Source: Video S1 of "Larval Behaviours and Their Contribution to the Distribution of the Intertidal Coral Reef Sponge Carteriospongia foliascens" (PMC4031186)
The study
The authors survey adults of this Great Barrier Reef sponge and test larval release, swimming, responses to light, and settlement on different surfaces. Larvae came from reproductive sponges kept in aquaria. Settlement (attachment to the substrate by the anterior end) and engagement in metamorphosis were scored separately.

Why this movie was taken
It illustrates what the authors score as engagement in metamorphosis. It is a single-panel, colour, time-lapse micrograph of one larva, with no fluorescent marker; colours are those seen under the microscope. Free larvae are described as cream with a dark interior, prolate spheroid, about 850 by 562 µm, with a pigmented posterior ring. The printed clock runs from 0:00:00 to 14:13:00, read here as h:min:s; 115 frames give about 7.5 min per frame on average. Time zero relative to release or attachment, the surface or water treatment used, and the scale are not stated. The blurred dark disc beside the larva is not identified.

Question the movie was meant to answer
How do the shape, outline and pigmentation of the larva change over the recording, if at all, and when?

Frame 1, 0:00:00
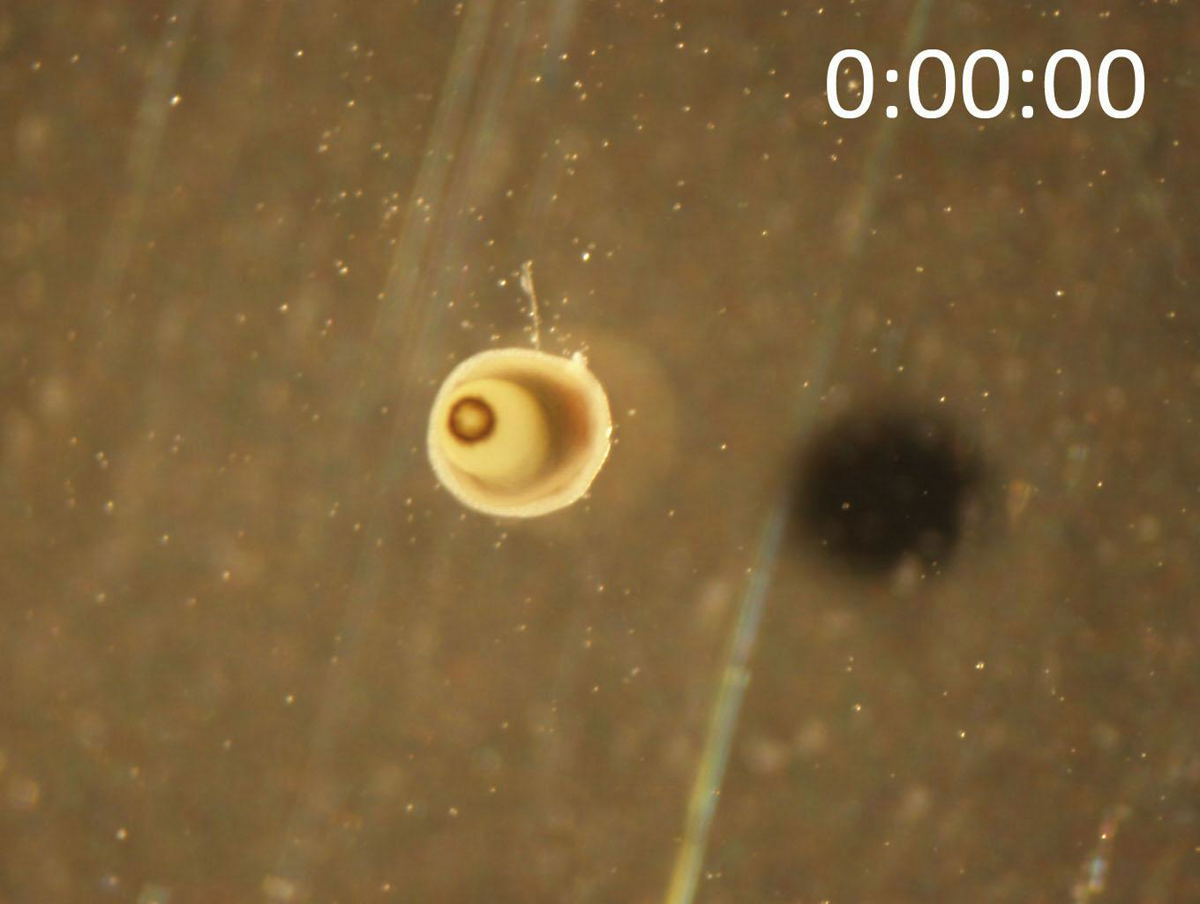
The animal is a sponge larva with no nerves or muscles. A ciliated outer cell layer encloses an inner cell mass, and a ring of pigmented cells marks the posterior pole. In another demosponge, Amphimedon, the light response has been traced to this pigmented ring, and a ciliated tuft beside such rings propels and directs many sponge larvae (PMC10332607). At settlement the anterior end adheres, and metamorphosis then dismantles the swimming body: in Amphimedon the larva becomes an encrusting mat within hours, while many surface cells die and others become migratory archeocytes (PMC4021757). A juvenile with canals and feeding chambers comes later. The recording tests when this larva loses its axis, its outline and its pigment ring.

The larva already appears to be attached by its anterior end and at an early stage of metamorphosis. We look down on its posterior pole, where the pigment ring is still compact and closed, so the posterior cells keep their larval arrangement. Below it the cream body remains a smooth dome, leaning to one side, while a broader, pale rim surrounds it with a nearly round but slightly uneven edge. That rim is probably tissue starting to spread over the substrate, with the browner zone inside it perhaps showing the darker interior cells. A single frame cannot prove attachment or spreading; a fixed position and a widening rim would support both.

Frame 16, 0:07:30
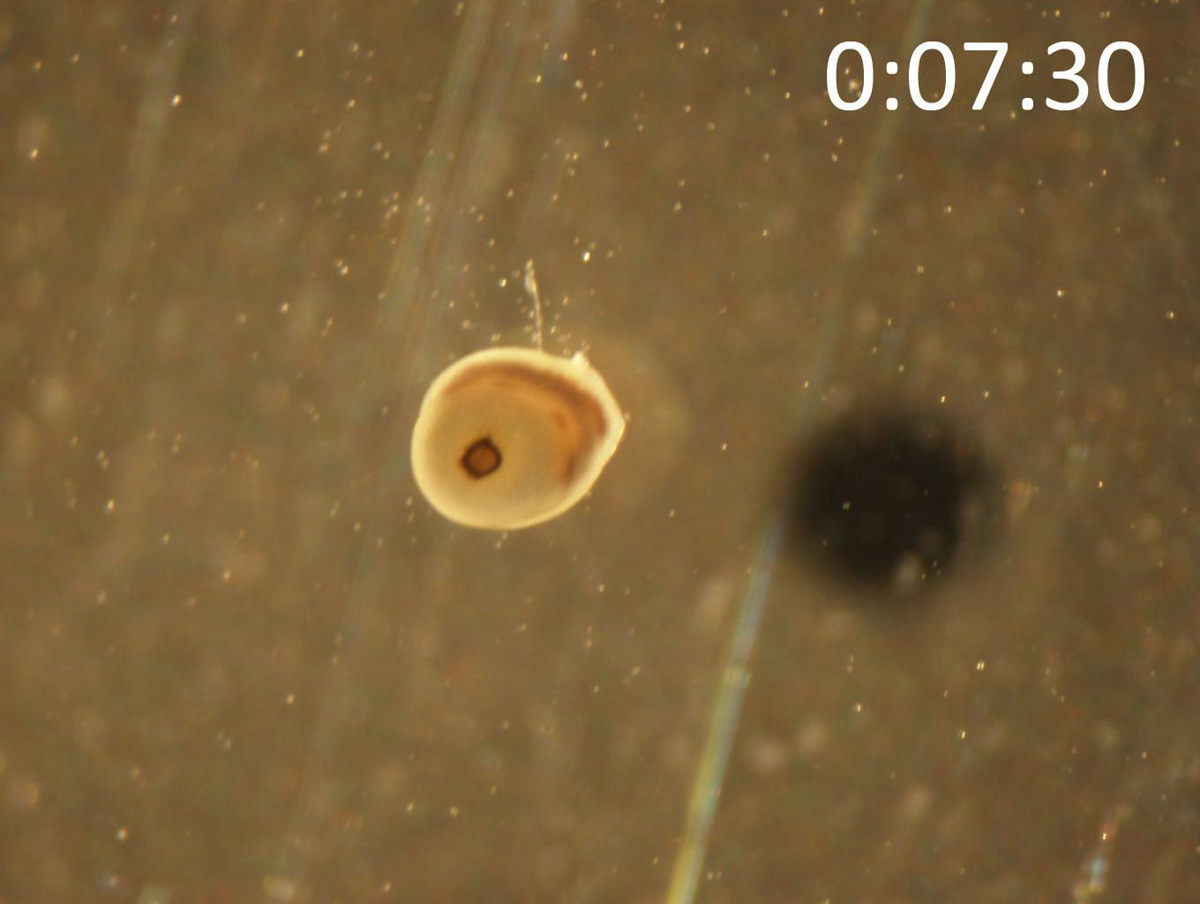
The larva is collapsing along its anterior-posterior axis and spreading as it does so, which supports attachment and early metamorphosis. The raised posterior dome sinks progressively and merges with the rim. For the first three minutes the outline does not widen; it then grows by about a seventh in one direction and less in the other, nearly all of it by seven minutes, while the upper edge stays beside the same debris. Spreading is uneven: one margin has drawn out into a blunt corner, perhaps where adhesion or cell crawling is locally stronger.

As the dome lowers, the pigment ring moves inward from the margin, becomes angular and loses about 30% of its area by 6:30, then stops shrinking. The opaque cream tissue also turns steadily more translucent and tan, and inside the ring it gives way to the reddish brown seen in the crescent opposite. The pale surface layer is probably thinning, and perhaps parting within the ring, so that inner cells show through; tilt alone would not do this. Minutes are short for new cell fates, so changes in cell shape, contractility and adhesion are likelier, though none is labelled here.

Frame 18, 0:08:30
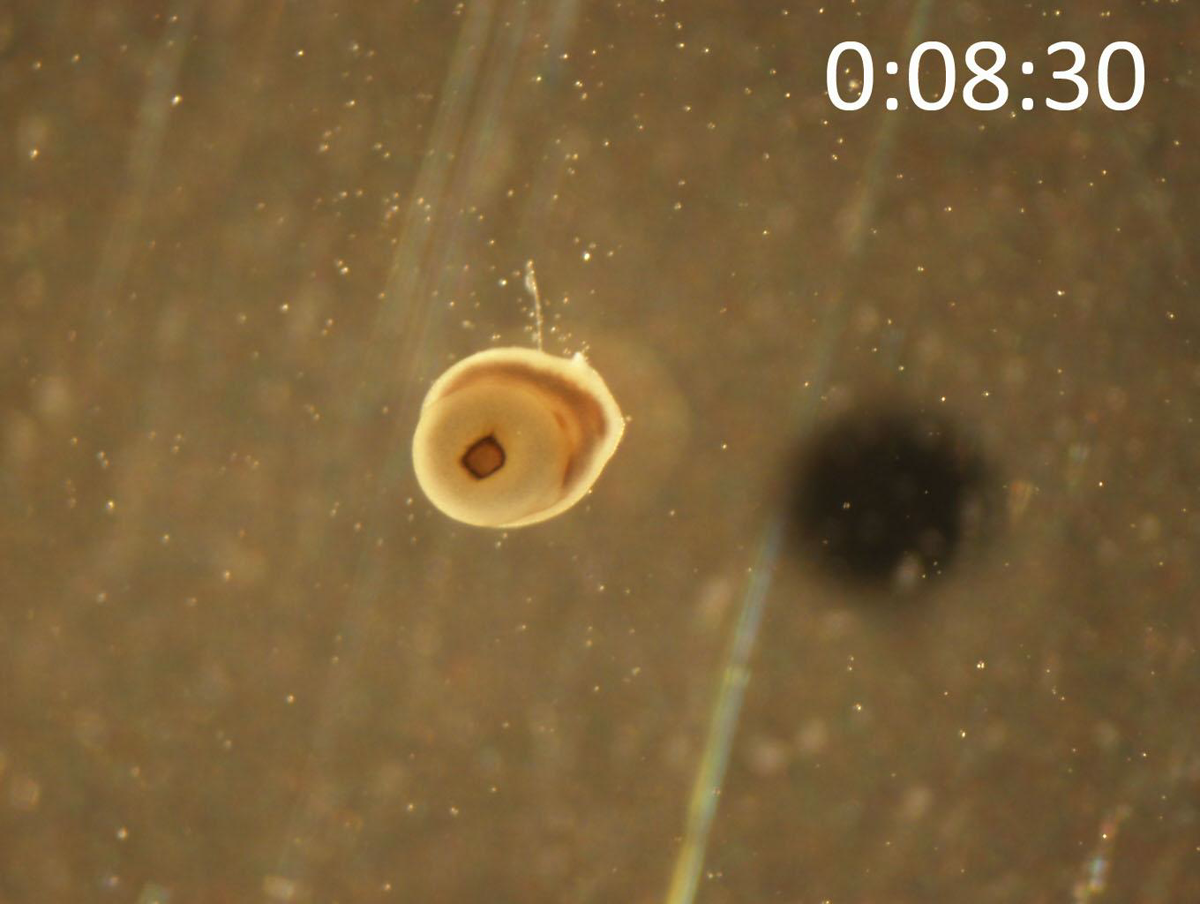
The larva stops widening, and its posterior tissue becomes marked off from the attached margin as a rounded cap. Over this minute a step appears where the cap meets the rim, with a notch in the outline there, while the blunt corner and overall footprint barely change, so the base probably stays anchored. The cap is clearly broader than the dome seen at the start, and its tissue stays thin and translucent, so this is a new form and not a return to the earlier one. From above, a furrow deepening around the cap's base and a slight rise of the cap would look alike.

The pigment ring, which had been shrinking, now widens by about an eighth in area into a sharper diamond, still around a brown centre. With no muscles, this probably reflects shifting tension in the surface cell layer, perhaps actomyosin-based, pulling the ring open while drawing in the cap's edge; a slight tilt could contribute.

A blurred, elongated body, probably a swimming larva, passes between frames without visibly displacing this one, consistent with attachment. Its shadow has nearly the same offset as the dark disc, so the disc is probably this larva's own shadow.

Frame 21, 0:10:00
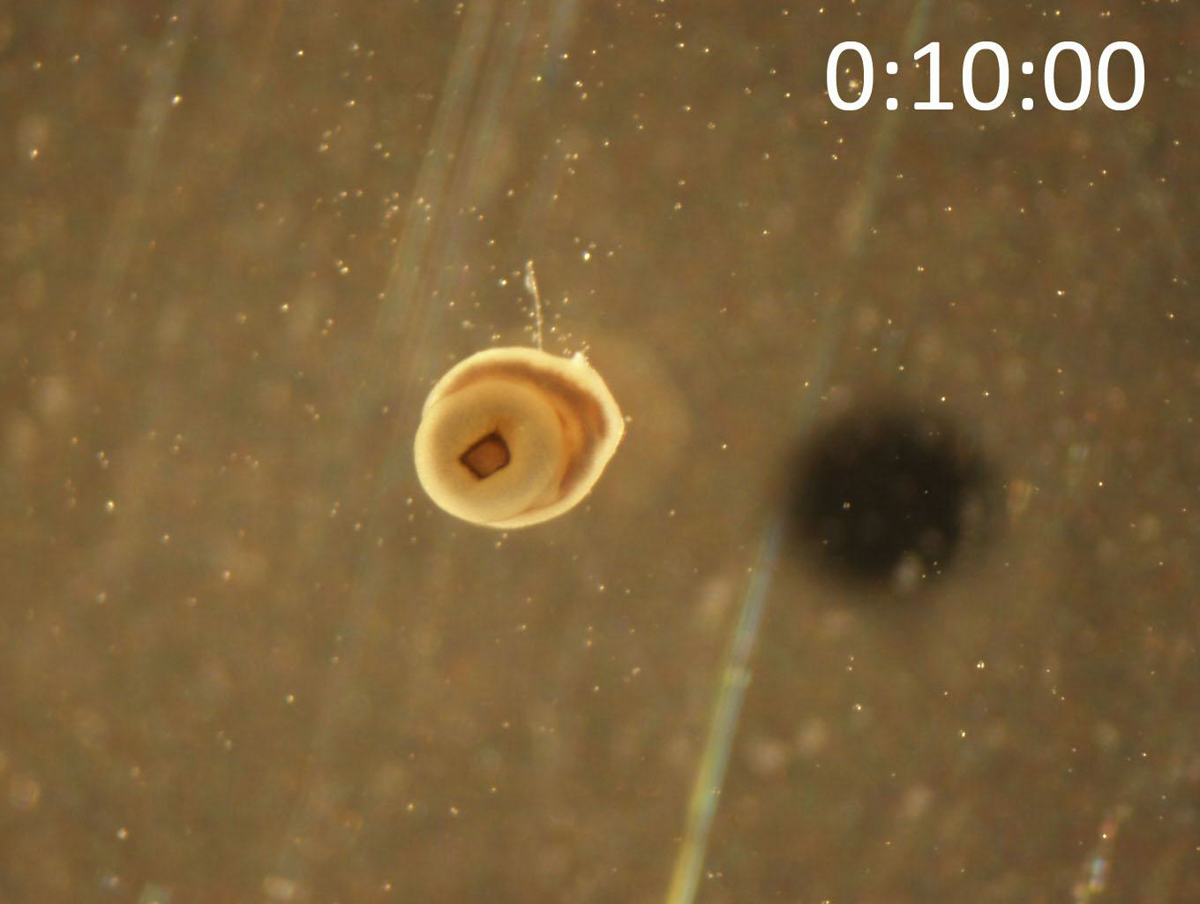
The posterior tissue keeps drawing in as a distinct cap over these 90 seconds while the base stays put. The cap's edge grows crisper and slightly narrower where it meets the rim, whereas the blunt corner, the brown crescent and the overall outline hardly move. The pigment ring stretches along one diagonal, turning from a diamond into a skewed rectangle; it lengthens by about a fifth with little change in width, and its area returns nearly to that at the start. It remains a closed dark border around a brown centre.

The ring cells therefore seem to be deforming as a linked group, with no visible dispersal or loss of pigment. Uneven tension in the surrounding surface layer could pull the ring open and out of round, though a slight tilt of the cap might contribute. The slow, steady widening fits sustained pulling by the surface layer, but viscoelastic relaxation after the earlier shrinkage remains possible. Spreading at the attached margin is, for now, at a standstill.

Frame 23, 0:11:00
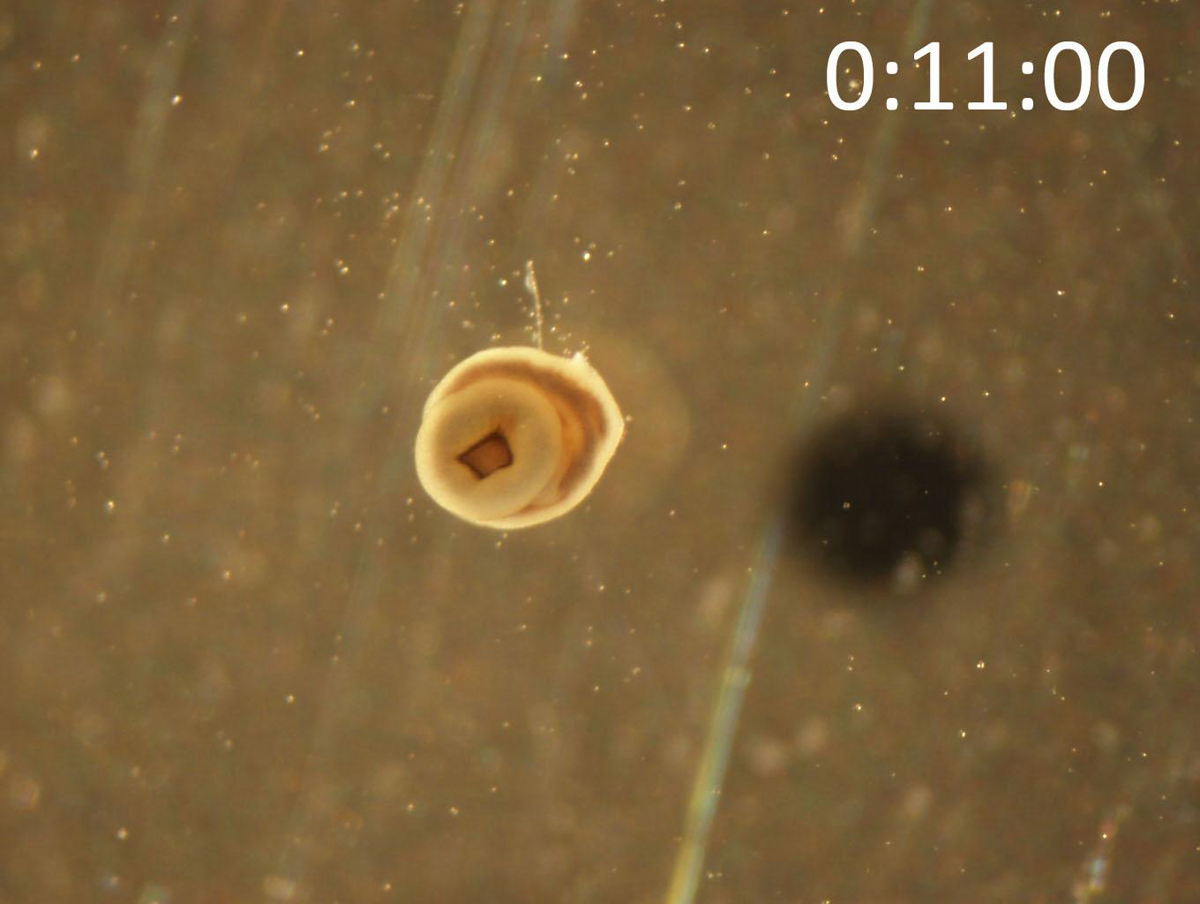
The pigmented ring keeps changing shape while the rest of the larva holds almost still. Over this minute the skewed rectangle becomes a kite, with one corner drawn out toward the nearer body margin and the opposite side widened, yet its border stays dark and closed. The posterior cap and attached rim barely change, so whole-body tilt explains the distortion less well than local forces do. Ring cells, or the surface cells around them, are probably pulling unequally while remaining joined; straight sides and sharp corners suggest a border under tension, with a few stronger pulling points. Folding of the surface around the ring could look similar from above. The rim has not resumed spreading.

Another blurred, elongated body, probably a swimming larva, crosses nearby without shifting this one. If so, larvae in the same dish are at different stages, and this one remains firmly anchored.

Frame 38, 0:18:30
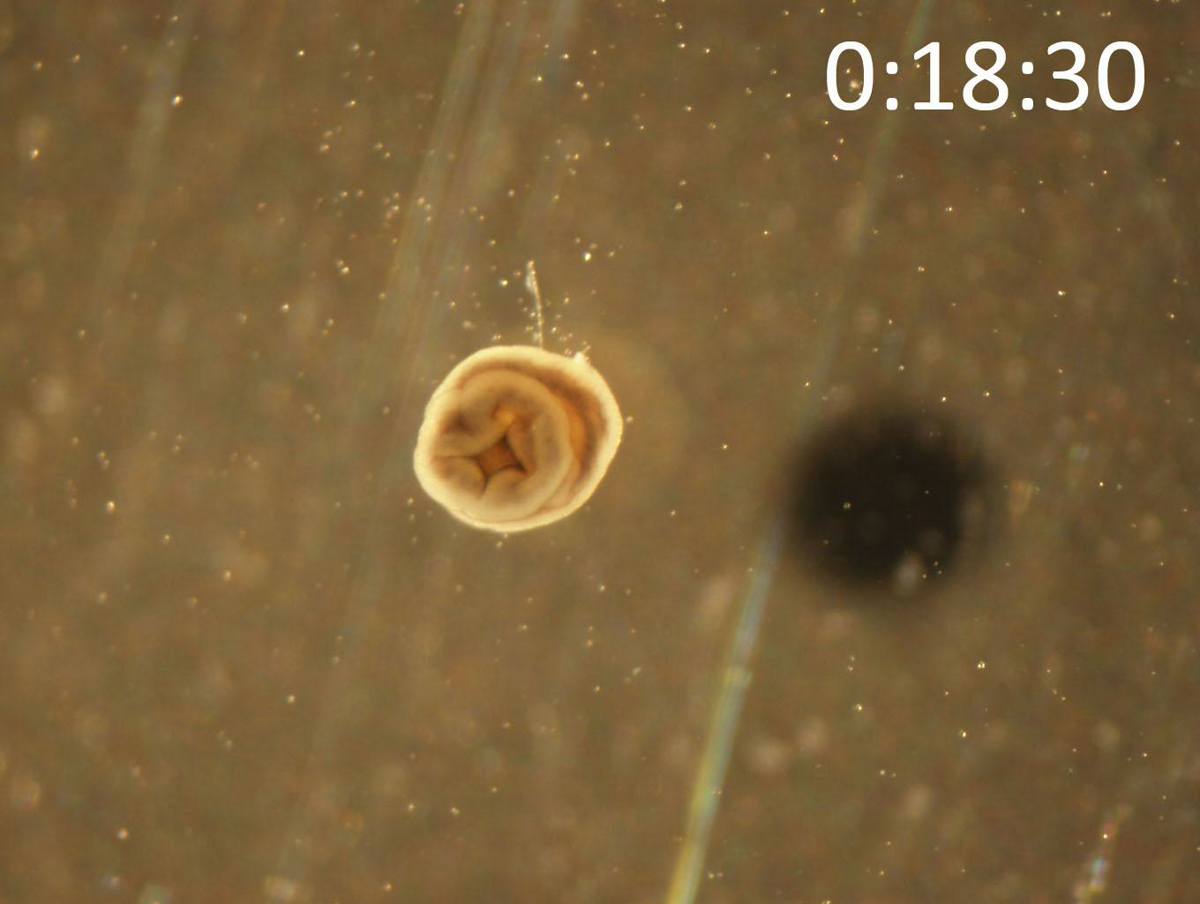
The posterior cap is folding in on itself while the attached base stays put. The ring's sides bow inward first, making a four-pointed star within about two and a half minutes. By four minutes, furrows run outward from its points and split the once-smooth cap into plump lobes, with a dark hollow on the side nearest the body margin. After that the folds deepen more slowly. The overall footprint barely changes, although the blunt corner rounds off, so the cap is reshaping without net spreading.

The surface layer probably now has more area than the sinking tissue beneath can support, so it buckles. A purse-string-like contraction around the ring, or inner cells withdrawing below it, could each produce this. The inward-bulging sides favour folding over my earlier idea of a straight border held taut. The ring cells still appear joined and pigmented along the star's edge, but that border looks thinner, and diffuse greyish patches have appeared on the lobes, separate from it. These patches could be pigment moving outward, inner cells seen through thinned tissue, or shading in the hollows; the view cannot separate them.

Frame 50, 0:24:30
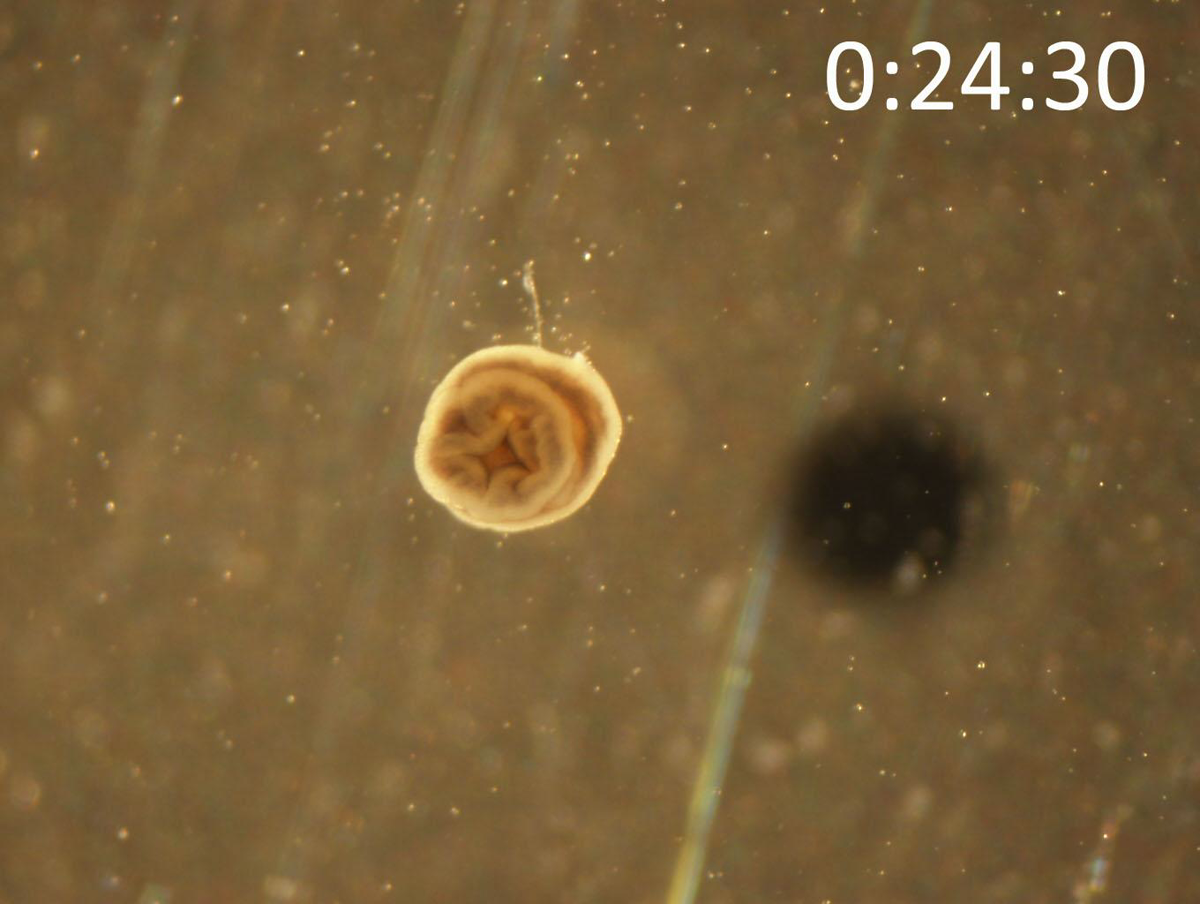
The posterior cap keeps crumpling within a fixed footprint: over six minutes the few plump lobes become narrower, more sinuous ridges, and brown furrows now reach farther toward the cap's edge. The change is gradual, with no sudden collapse or recovery. The central star is more pinched and irregular, so the pigment ring is harder to trace as one continuous border. Its cells may be carried into the folds or starting to separate, but furrow shadow prevents a choice, and pigment loss is not shown.

Finer wrinkling fits a surface layer that is still losing support from below, perhaps as inner cells withdraw or the cap deflates. A single purse-string around the ring would less readily explain new creases away from it, though it could still contribute. The outer rim hardly advances, while its edge becomes faintly scalloped on the side near the brown crescent. This could be local surface shrinkage or uneven adhesion, but it is not yet clear spreading.

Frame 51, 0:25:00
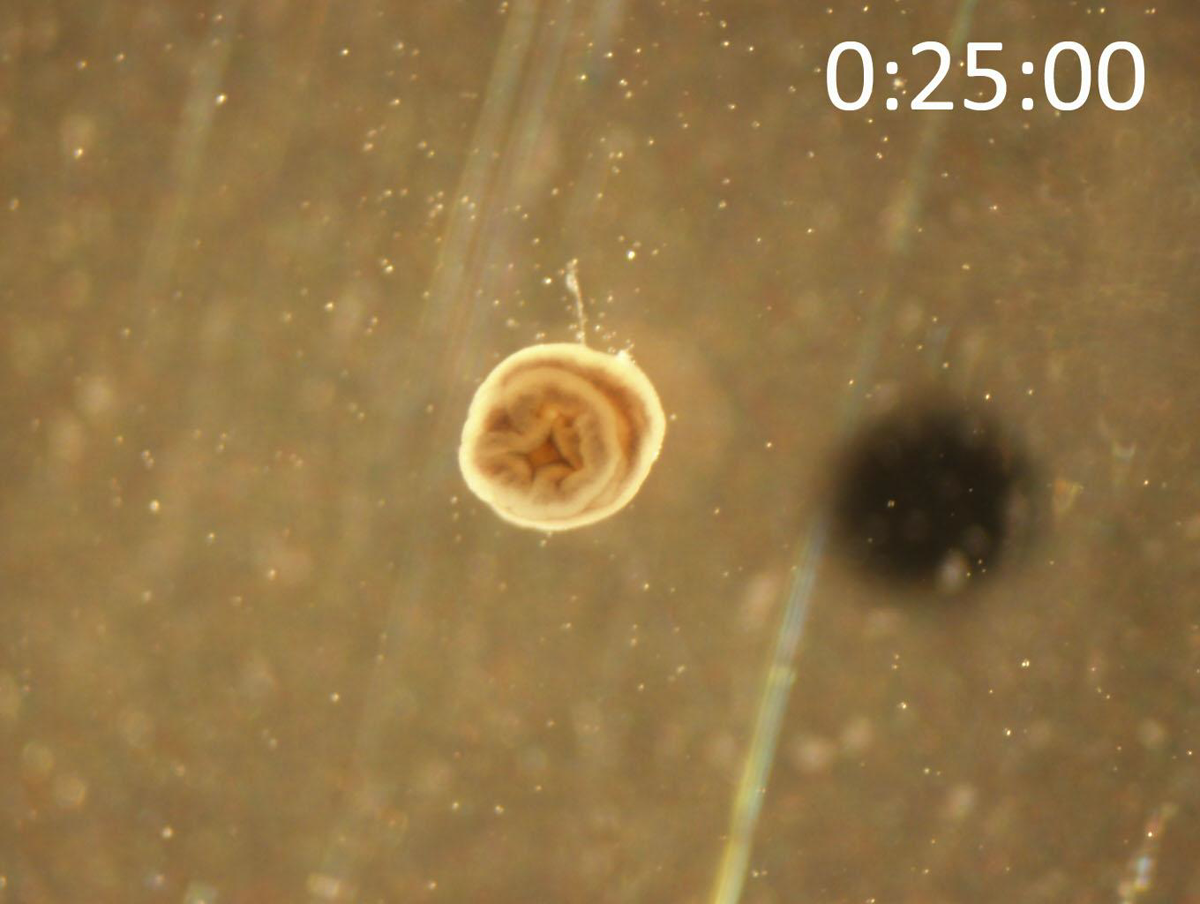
The larva does not visibly change over these 30 seconds. The cap keeps the same sinuous ridges around the same pinched star, and the brown crescent, faintly scalloped margin and overall footprint are unchanged. The larva and the debris around it shift together because the view was moved, so this is not crawling or detachment, and the animal's unchanged place among the debris again fits firm attachment. The rim looks paler and thicker, but the background also brightens, so this cannot be read as pigment loss or new spreading.

This stability suggests that the folds are held in place for at least half a minute and are not flickering with rapid contractions. It fits the slow crumpling seen over the previous six minutes, probably driven by gradual loss of support beneath the surface layer or sustained tension within it. So short an interval cannot separate these two, nor show whether the ring cells are still joined within the furrows.

